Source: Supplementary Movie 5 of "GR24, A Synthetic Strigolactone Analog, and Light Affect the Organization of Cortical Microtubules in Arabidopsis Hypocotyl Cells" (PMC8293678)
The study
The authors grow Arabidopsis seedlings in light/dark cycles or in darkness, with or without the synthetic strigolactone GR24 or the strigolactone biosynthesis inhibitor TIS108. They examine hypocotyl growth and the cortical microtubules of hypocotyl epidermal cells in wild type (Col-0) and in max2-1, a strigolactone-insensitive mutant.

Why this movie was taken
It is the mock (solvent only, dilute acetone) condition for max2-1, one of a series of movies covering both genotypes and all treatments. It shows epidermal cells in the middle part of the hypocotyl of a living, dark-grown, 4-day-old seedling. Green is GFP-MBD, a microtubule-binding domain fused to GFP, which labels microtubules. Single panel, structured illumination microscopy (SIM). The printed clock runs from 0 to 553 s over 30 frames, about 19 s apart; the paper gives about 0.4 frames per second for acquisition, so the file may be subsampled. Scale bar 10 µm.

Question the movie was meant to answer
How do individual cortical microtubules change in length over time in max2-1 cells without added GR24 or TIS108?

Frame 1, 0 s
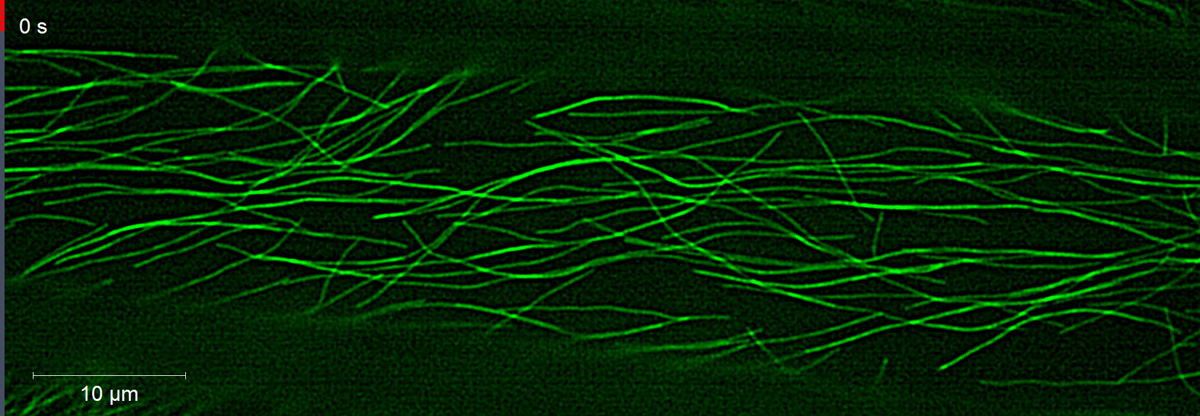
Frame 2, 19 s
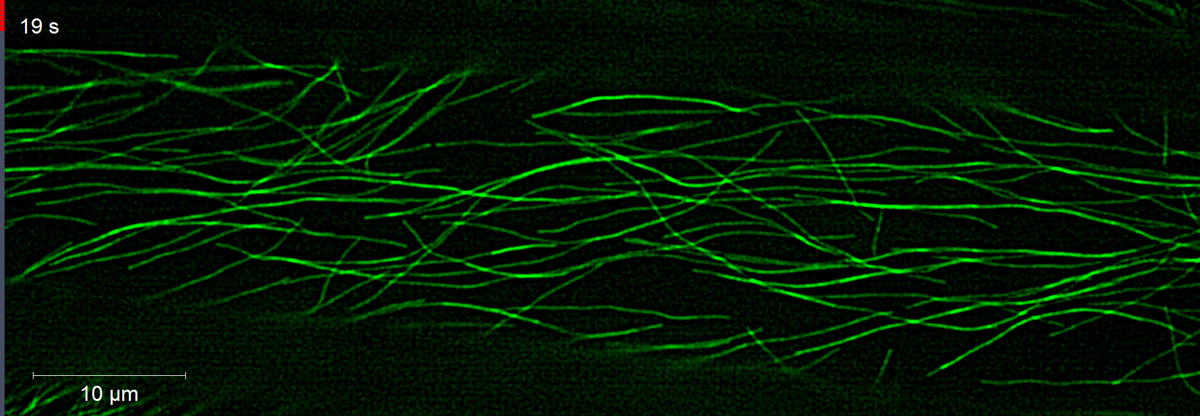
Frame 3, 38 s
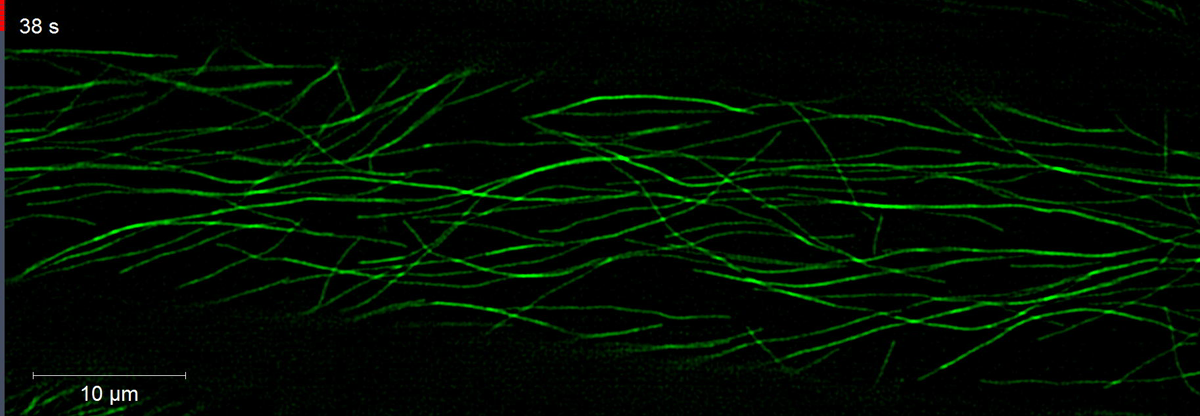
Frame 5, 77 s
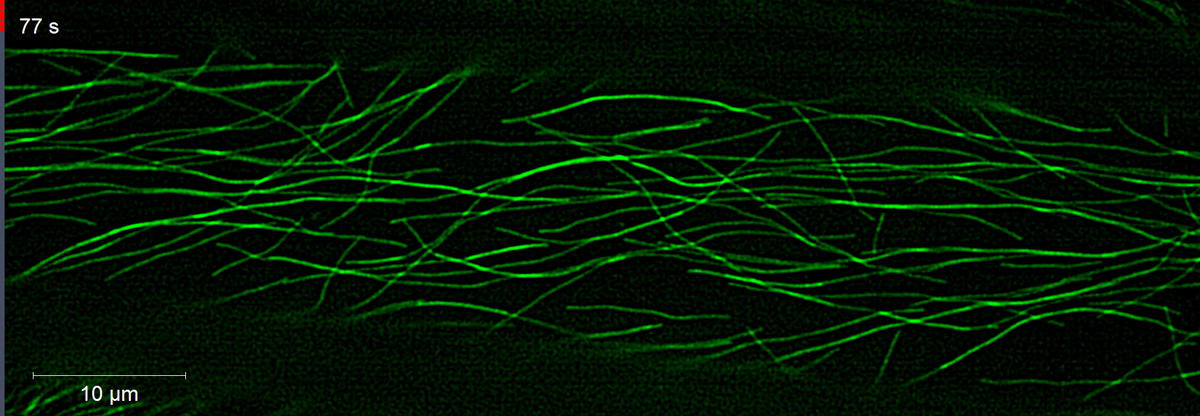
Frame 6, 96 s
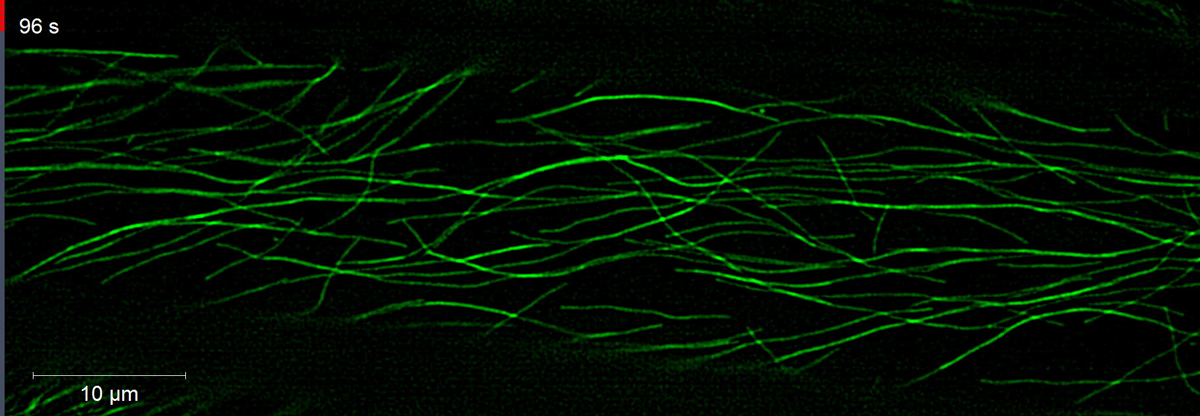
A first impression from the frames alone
Two collinear microtubules meet end to end, overlap and separate, with one end retreating twice to nearly the same place. Seen: a small gap between two aligned ends closes by 38 s and becomes a short bright overlap that persists to about 191 s. At 210 s the gap reopens because the right filament's left end has retreated, while the left filament's right end has stayed fixed. The retreated end stays put until at least 267 s. It later grows left again, retreats over two intervals to nearly the same place at 477 s, and regrows to 553 s. By then the original left partner appears to be gone, so an overlap partner on that side is not needed for the stop. Inference: the fixed end is probably a minus end and the moving one a plus end, so the two point the same way, as expected if one microtubule had earlier been cut. Such relay overlaps could build long bundles from short polymers and keep the track after breaks. A hidden partner ending at the stop is an alternative.

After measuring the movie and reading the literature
One microtubule regrows twice from one spot
In one plant cell, a single microtubule twice shrank back to almost the same spot and regrew, first alongside a neighbouring microtubule and then, after that neighbour had vanished, along a slightly different path.

What could not be tested comes first. There is no polarity marker, no marker for rescue, cutting or nucleation, and no fair count in other movies. All that follows is one moving end, two of two retreats, in one cell.

Two longitudinal microtubules lie end to end, separated by a small gap in the first frame. The left one has a static right end near 431 px. The right one has a moving left end that grows at about 1.7 µm/min, meets the left filament by 38 s and runs along it, making a bright overlap up to about 2.5 µm long.

Between 191 and 210 s the moving end shortens by about 2.8 µm, stops at 451-452.5 px and waits at least 76 s. It then regrows. Meanwhile the left filament shortens from its far side and is gone by 382 s. The regrowing filament then takes a straight path about 0.45 µm from the old curved one. It shortens again, is at 450.0 px at 477 s, and regrows to the end. The stops as imaged differ by 0.12 µm; with 19 s sampling the true turns agree within about 0.4 µm. The first reader's description is confirmed. One addition cuts against its suggestion that such relays keep the track: the second growth did not retrace the partner's path.

Is a hidden neighbour responsible for the stop? Brightness across 452 shows no step (ratio 1.07-1.26), and the right filament is equally bright when extended and retracted. However, of two control sites with an edge in the kymographs only one gave a clear step (0.51; the other 0.80), and the overlap is 3.1 times rather than twice as bright, so intensity is not linear. A hidden partner is disfavoured, not excluded. A nucleation site or seed at 452 is untouched by this test.

Is the repeated stop special? With the paper's own max2-1 rates, a shrinking end runs about 5.3 µm before rescue, so stopping within 0.3 µm of an earlier stop has about a one in ten chance. With dozens of ends in view, one such pair is unsurprising; the long pause is not covered by this estimate. Other ends here return to fixed edges, and Figure 8D draws such a case from this movie without comment.

The moving end is best read as a plus end because its rates match the reported ones, and the partner's static end as a minus end. Parallel polarity is inferred; a cut origin is not shown.

The nearest paper I opened describes rescue and coupled growth in MAP65 bundles in vitro. What is left is a single clear in vivo example, and the key paper on severed plus ends could not be opened. Fast raw frames with EB1 and CLASP, scoring many isolated ends against the chance distribution, would decide it.

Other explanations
1. Hidden partner ending at 452 (about 15%). For: static edges with repeated returns exist in this movie (E, G). Against: no step at 452 (1.07-1.26), and right-filament brightness relative to the single left filament is alike when extended (0.94±0.07) and retracted (0.96±0.16). Limits: only 1 of 2 control sites gave a clear step (E 0.51; G 0.80), and display intensity is not linear, so this disfavours but does not exclude it.
2. Fixed nucleation site or stable seed at 452 (about 15%). For: the pause there; f1-2 growth extrapolates back to about 453. Brightness cannot exclude it. Against: no visible seam or spot.
3. Stabilised rescue site such as a GTP island, CLASP patch, severing scar or cortical anchor (about 20%). For: two close stops and the pause. Against: 2 events, no marker.
4. Antiparallel overlap (about 15%, a separate question from the stop). The static right end argues against a plus end there, but a paused plus end is possible; EB1 is needed.
5. Display artefact (under 3%). Drift is sub-pixel, and gap and overlap persist over many frames despite per-frame scaling.

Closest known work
Nearest opened: PMC3578873 (passages), MAP65-1/4 bundles in vitro and a model in which shrinking can stop near the end of a crosslinked neighbour, with more rescue between parallel microtubules. Same: coupled growth and rescue in overlaps. Differs: in vivo; the stop is about 1.4 µm outside the visible overlap; the second stop has no visible partner. Left as new: only this one in vivo example.
PMC3260198 (abstract passage): slowly hydrolysed GTP-analogue islands promote rescue in vitro; no island is shown here.
PMC7290007 (passages): SIM and kymographs of cortical bundles and MAP65-2 in Arabidopsis; no repeated-stop claim in the passages read.
PMC10095967 (passages): model of severing-made plus ends that grow or shrink; cites Lindeboom 2019.
PMC6314540 (Lindeboom 2019, CLASP at severed plus ends): not in the open collection, not read, so novelty against it is unchecked.
PMC7280784, PMC13229199, PMC10756542, PMC10980340: search openings only.

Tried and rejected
A wide-window step fit locked onto texture at 470-480 px in many frames and was replaced by half-maximum crossing (8 versus 34). A check's left-filament values of 424 in f25-28 are the search start (no filament left) and its f17 value comes from a nearly black frame; both ignored. The brightness test for a hidden partner had one clear and one weak positive control. The census of repeated stops was contaminated by crossings, missed the f11-12 retreat and caught the later one only as a f24 loss; not used as a rate. The overlap ratio of 3.1 exceeds 2, so filament counts are not claimed.

